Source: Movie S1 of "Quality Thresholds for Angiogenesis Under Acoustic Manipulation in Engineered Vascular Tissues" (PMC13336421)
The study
The authors mix human cardiac endothelial cells, human placental pericytes and fibroblasts into a fibrin hydrogel, expose the liquid gel to ultrasound while it sets, and follow the resulting tissues for 7 days.

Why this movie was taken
It shows the acoustic treatment itself. Fibrinogen (5 mg/mL) carrying the cells is mixed with thrombin to start gelling and loaded into a well of a chamber slide (9.4 × 10.7 mm per well). The slide sits in a water bath between two piezoelectric transducers driven at 1.66 MHz to produce standing waves, for at least 7 min in the standard protocol. Brightfield, no fluorescent marker, single view; filmed in real time with an iPhone 16 on a Leica M80 stereo microscope at 2X. No clock or scale bar is known. Not stated: the exact cell mix in this well (probably all three types), which sides the transducers are on, and when the sound is switched on relative to the first frame.

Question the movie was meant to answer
Does the distribution of cells in the well change during acoustic treatment, and if so how, where and how fast?

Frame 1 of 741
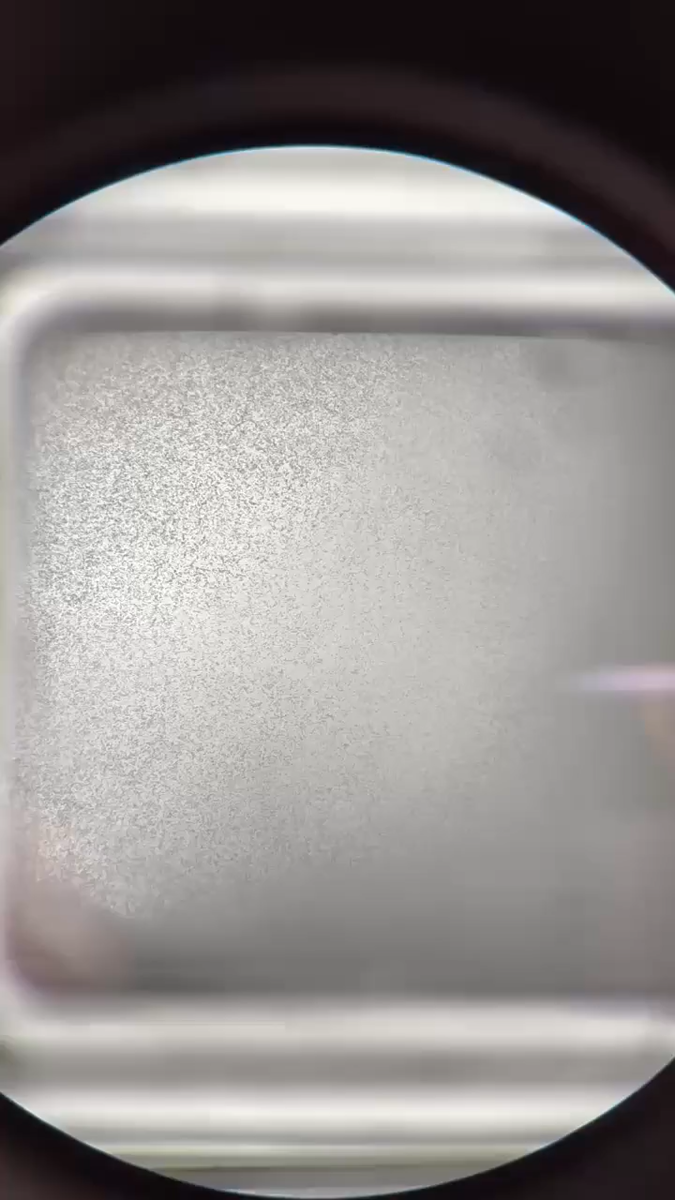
The well holds a living tissue at its earliest stage: rounded, suspended human cells, probably cardiac endothelial cells, placental pericytes and fibroblasts together, in fibrinogen that thrombin is converting to fibrin. Thrombin clips fibrinopeptides from fibrinogen, and the resulting monomers assemble into fibres that branch into a gel. Until that network sets, cells can drift, sink or be pushed; afterwards they are held, and over days endothelial cells can build vessel-like networks supported by the other two types.

The experiment probes that mobile window. In a standing wave, cells that are denser and less compressible than the liquid are normally driven to pressure nodes, half a wavelength apart: about 0.45 mm at 1.66 MHz, assuming a water-like sound speed. This is passive transport, much faster than crawling, and it competes with gelation and sedimentation.

At this moment the cells appear dispersed: fine, irregular speckle, contrasted by light scattering, fills the clearly resolved part of the well without regular bands or large clumps. The speckle fades toward the opposite side and one long wall, but uneven lighting and focus could explain this, so it does not show fewer cells there. Either the sound is off or it has not yet visibly patterned them; one frame cannot show how far the fibrin has set.

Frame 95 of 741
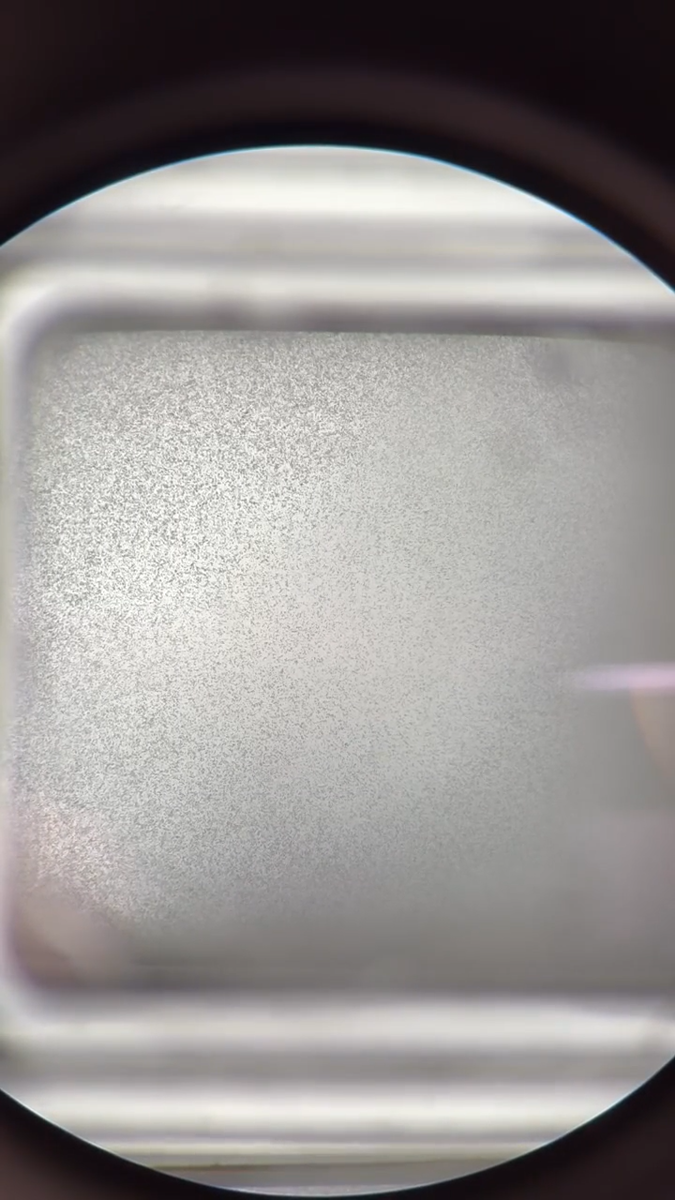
The cells stay dispersed, with no bands at the expected half-wavelength spacing and no growing clumps, so no standing wave is visibly sorting them yet. Over about 3 s (if the phone recorded near 30 frames per second), the speckle near the middle of the well stays in place apart from a small shared wobble, probably vibration from handling. In other fibrin gels, ultrasound arranges cells into bands within seconds (PMC9570200), so the sound is probably still off, though a field too weak to show would look the same.

The cells are not quite still, however. Those near the visible short wall and those on the opposite side creep toward the middle at about 2–7 µm/s while the well walls stay put. This is probably slow flow left over from loading, or convection from sinking cells or warming. It shows that the fibrin in the layer in view has not yet locked the cells in place.

Speckle is now resolved farther toward the dim side and the long wall, mostly within the first second and without cells travelling there. This supports the earlier caution: the initial fade was largely image quality, not a cell-poor region.

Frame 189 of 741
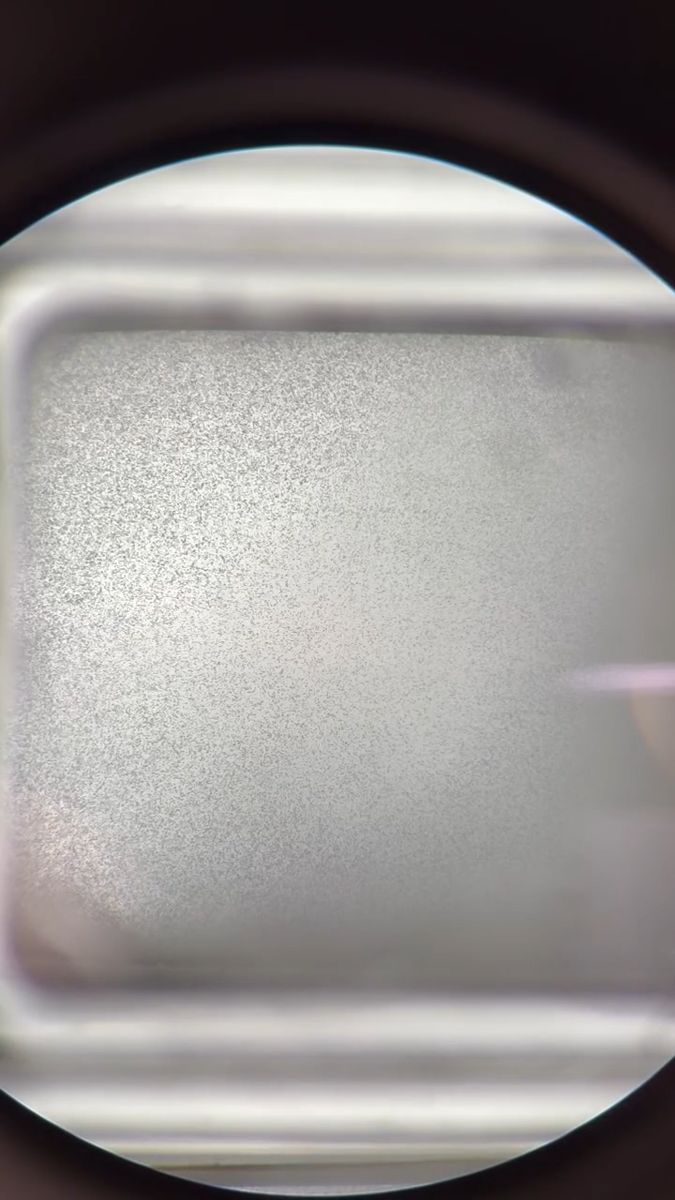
The cells have started to gather toward regularly spaced rows, though so weakly that the speckle still looks almost uniform at a glance. From about 4 s (at 30 frames per second), they begin to thin out between evenly spaced lines parallel to the long walls and to become denser along them. This grows steadily to the end of the interval and is strongest in the half nearest the sharply resolved long wall. Before that moment no such order was developing, so the sound probably came on at about 4 s. Cells near that long wall also surge sideways by about 10 µm within half a second then, perhaps a pulse of flow as the transducers started.

Acoustic radiation force toward pressure nodes is the likely cause, because cells on both sides of a line move toward it. Their average approach is slow, about 2 µm/s with the fastest near 4 µm/s, although overlapping layers of cells may hide faster ones. That is a modest push, yet far quicker than crawling, which takes minutes to hours and needs adhesion to fibrin. It also shows that the matrix still yields.

The slow creep of cells from both ends of the well toward its middle continues, so some background flow accompanies the sorting.

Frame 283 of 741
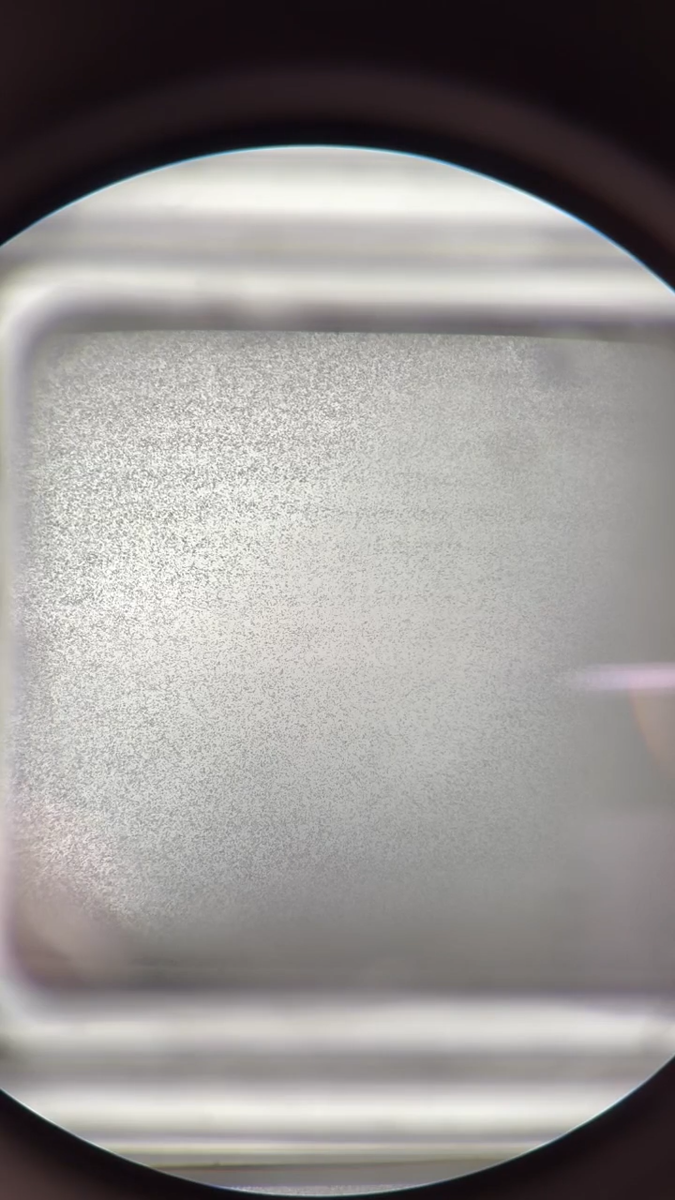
The cells keep gathering, and their rows parallel to the well's long walls can now be seen directly, if faintly. Row contrast more than doubles at a steady pace over about 3 s (at 30 frames per second), so the sound is probably still on. The rows are clearest in the half nearest the sharply resolved long wall. Much weaker traces are present in the opposite half, so the patterning is uneven rather than confined to one side.

Acoustic radiation force remains the likely cause, pushing cells toward pressure nodes from both sides. Neighbouring rows lie about 0.48 mm apart, scaled from the well's width, close to the expected 0.45 mm. Cells on the flanks of rows still approach at about 2 µm/s on average, so most have moved only around 10 µm since sorting began. With up to about 0.22 mm to travel, few can have reached a node, which explains why many still lie between rows.

The fibrin still yields to this small force. Near the visible short wall the rows already tilt slightly, perhaps because reflections distort the wave. The unevenness could reflect a weaker field, poorer visibility, or both.

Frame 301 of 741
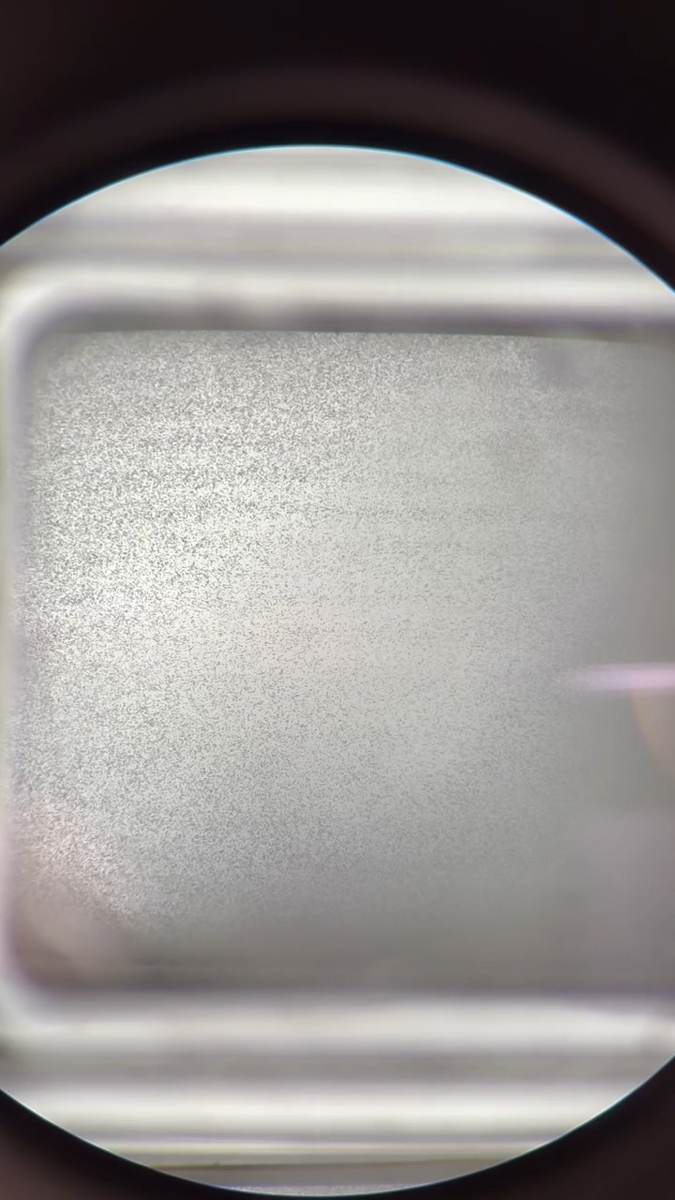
The cells are still being drawn into rows at the same slow pace: over about 0.6 s (at 30 frames per second), row contrast in the half nearest the sharply resolved long wall rises by about a tenth. The eye barely catches this, but it is a steady gain, so sound is probably still on and fibrin still yielding. The rows keep their places parallel to that wall, with many cells scattered between them. No clumps form and the rows do not drift together, so the cells are collecting at fixed positions, as in a standing wave, even though a slow flow still carries some along the rows.

At this scale viscous drag stops a cell almost as soon as the force ends, so the gathering tracks the sound closely. Incomplete sorting is expected: the cells move only a few micrometres per second, and radiation force is weakest near nodes and antinodes, so cells starting near antinodes leave late. Speed also rises with roughly the square of cell radius, so smaller cells probably lag.

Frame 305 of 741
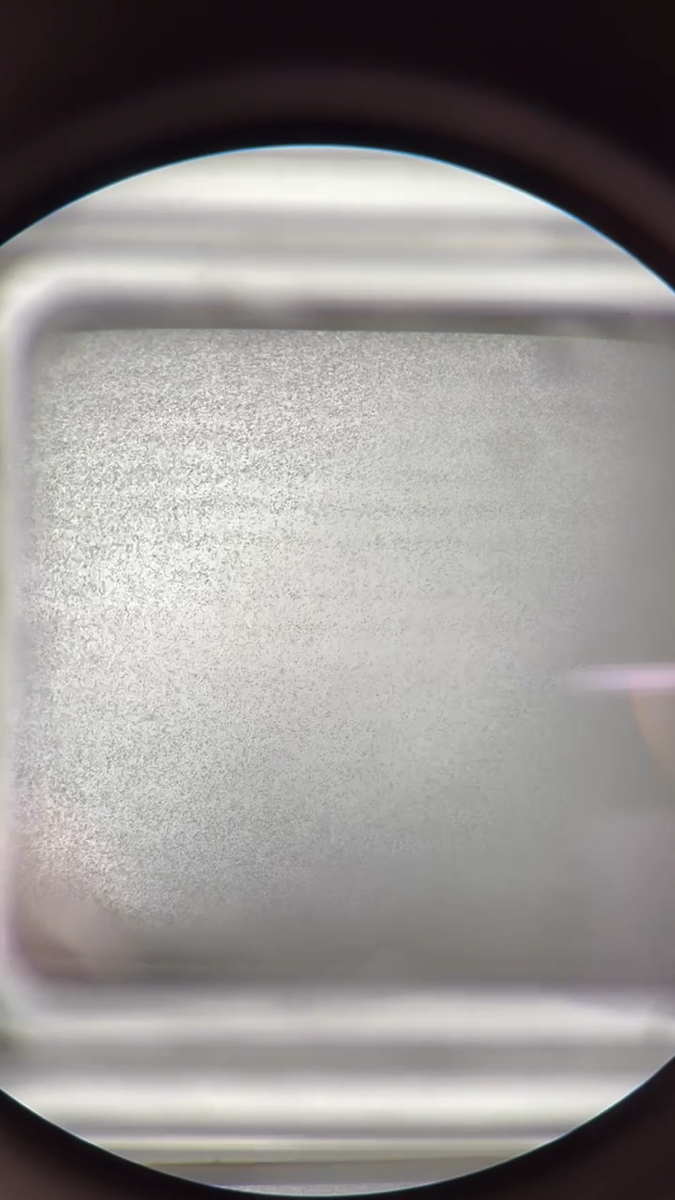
The cells did not visibly rearrange in this interval. The faint rows in the half nearest the sharply resolved long wall keep their places, with many cells still scattered between them. Only about 0.13 s has passed (at 30 frames per second), so cells approaching nodes at a few micrometres per second would cover less than a micrometre. The stillness therefore fits continued slow acoustic sorting, but equally fits sound having just stopped or fibrin beginning to hold the cells.

The speckle abruptly turns softer and streakier, and is partly lost toward the opposite long wall. This happens across the well within a few frames, along with a slight shift of the well itself, so it is image blur: the cells have not elongated, joined into chains or left that region.

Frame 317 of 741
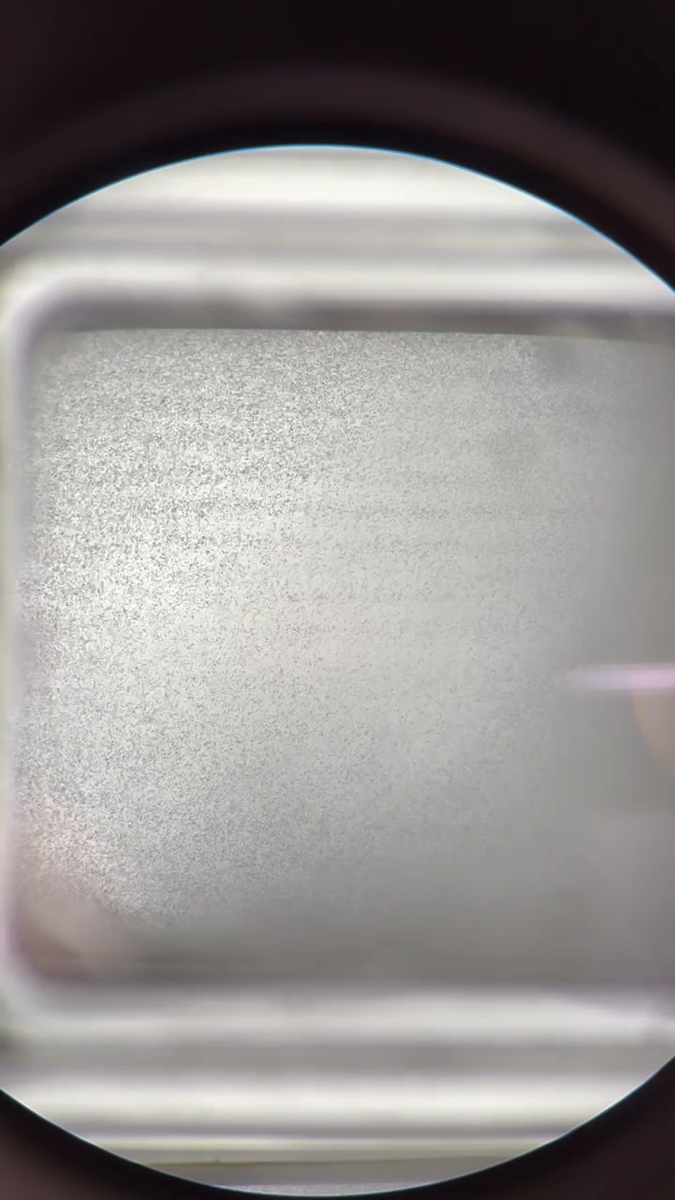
The cells hold the same partly sorted pattern, with no clear new gathering over about 0.4 s (at 30 frames per second). Faint rows persist in the half nearest the sharply resolved long wall, with many cells still between them. At a few micrometres per second, cells would move only a micrometre or two, far less than a cell diameter, so this interval cannot separate continued slow sorting from sound off or setting fibrin.

The clearest neighbouring rows remain about 0.48 mm apart, scaled from the well's width. That is compatible with the expected 0.45 mm between pressure nodes and supports a standing wave as the organiser.

The speckle is still soft, only slightly grainier than just after the blur began, and it remains poorly resolved toward the opposite long wall. The rows stayed put while the texture changed, so the streakiness gives no sign of cells elongating or joining.

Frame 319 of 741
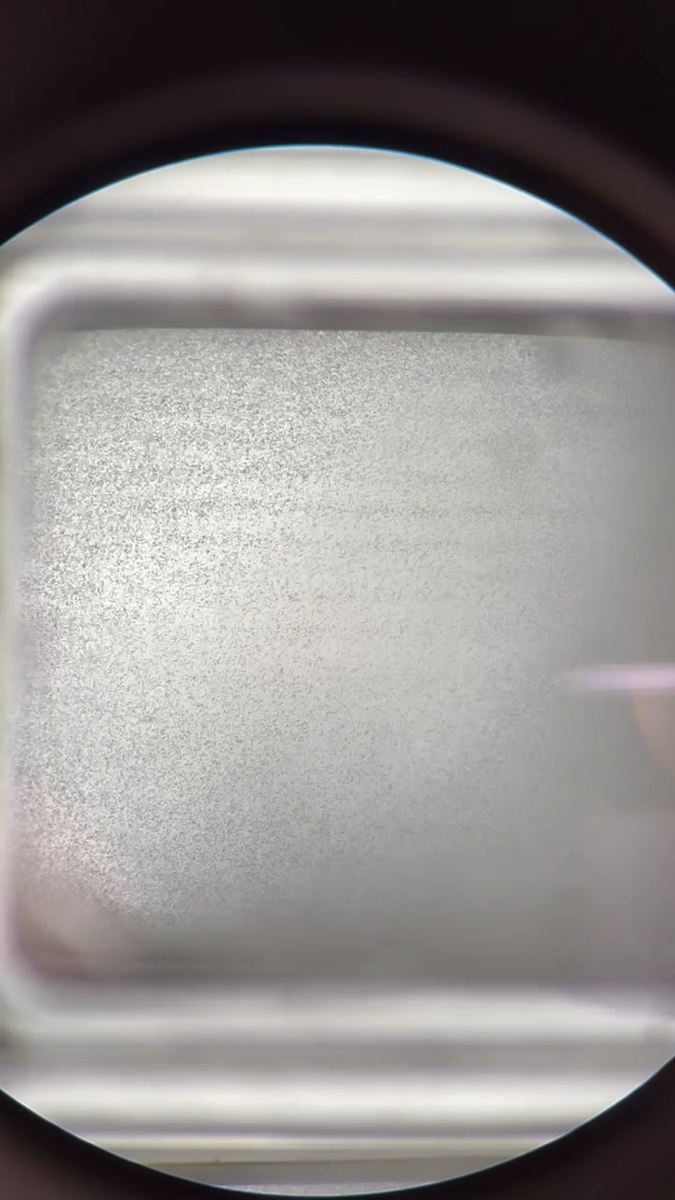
The cells did not visibly rearrange: the faint rows in the half nearest the sharply resolved long wall keep their places, with many cells still between them. Only about 0.07 s has passed (at 30 frames per second), so cells moving at a few micrometres per second would cover well under a micrometre, too little to see here. The interval therefore rules out only an abrupt event, such as a burst of streaming or a sudden jump of the rows. It cannot show whether sound is still sorting the cells or fibrin has begun to hold them.

Toward the opposite long wall, the speckle changes only in fine grain and contrast, with no shared direction. That is image flicker, so it gives no evidence that cells there are moving or gathering into rows.

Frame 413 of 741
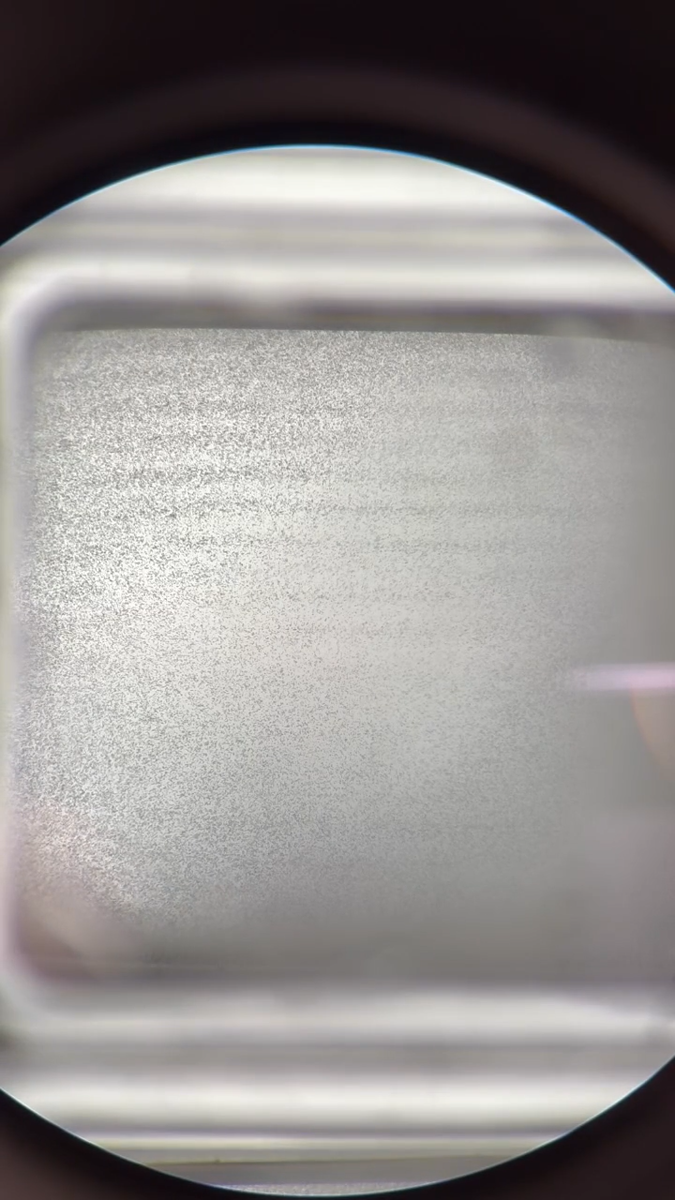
The cells are still being drawn into rows, so sound is probably still on and the fibrin around them still yields. Over about 3 s (at 30 frames per second), the rows in the half nearest the sharply resolved long wall gradually darken and become more continuous as the gaps between them lighten. Cells on both sides of a row still approach it at roughly 2 µm/s on average. Sorting had therefore not stopped during the last few short intervals; it was too slow to see over a fraction of a second.

Row contrast in that half now climbs faster than before the blur. A stronger field could do this, but so could focus settling on a depth where the cells are better sorted.

The rows grow in place, as expected when cells move to fixed nodes. Their direction implies a wave running between the long walls, so the transducers probably face those walls. Cells near the visible short wall also drift along the rows toward the middle at about 8 µm/s, so a slow flow moves individual cells without moving the rows.

Sorting remains incomplete: many cells still lie between rows, and the opposite half shows only very faint ones. A weaker field there is possible, but poorer visibility contributes. If fibrin sets now, it would lock in this uneven cell density.

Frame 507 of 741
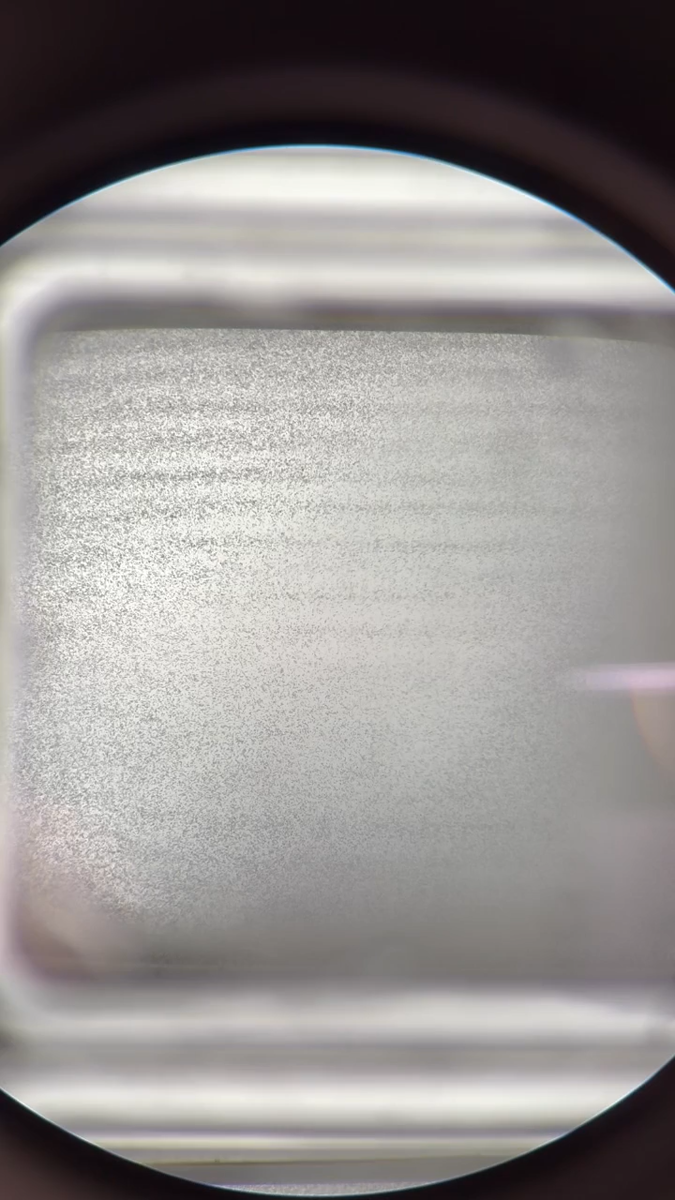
The cells are still gathering into rows, so sound is probably still on and the fibrin has not yet stopped them. Over about 3 s (at 30 frames per second), row contrast in the half nearest the sharply resolved long wall rises by about two fifths, and the gaps between rows clear further. The rows keep their places, still about 0.48 mm apart, consistent with fixed pressure nodes.

Sorting has now lasted about 13 s and remains incomplete. The measured approach of about 2 µm/s, with the fastest near 4–6 µm/s, is enough to explain this: most cells have moved only tens of micrometres of the up to 0.22 mm they may need. A modest field, late-leaving cells near antinodes and thickening fibrin could all keep them slow.

Rows reach close to the visible short wall and bend slightly there, perhaps because wall reflections distort the wave. Cells in that region also keep drifting along the rows toward the middle at about 8 µm/s, so the gel there is not holding them. The opposite half has weak rows, still rising slowly in contrast, but poorer visibility prevents comparing how well its cells are sorted.

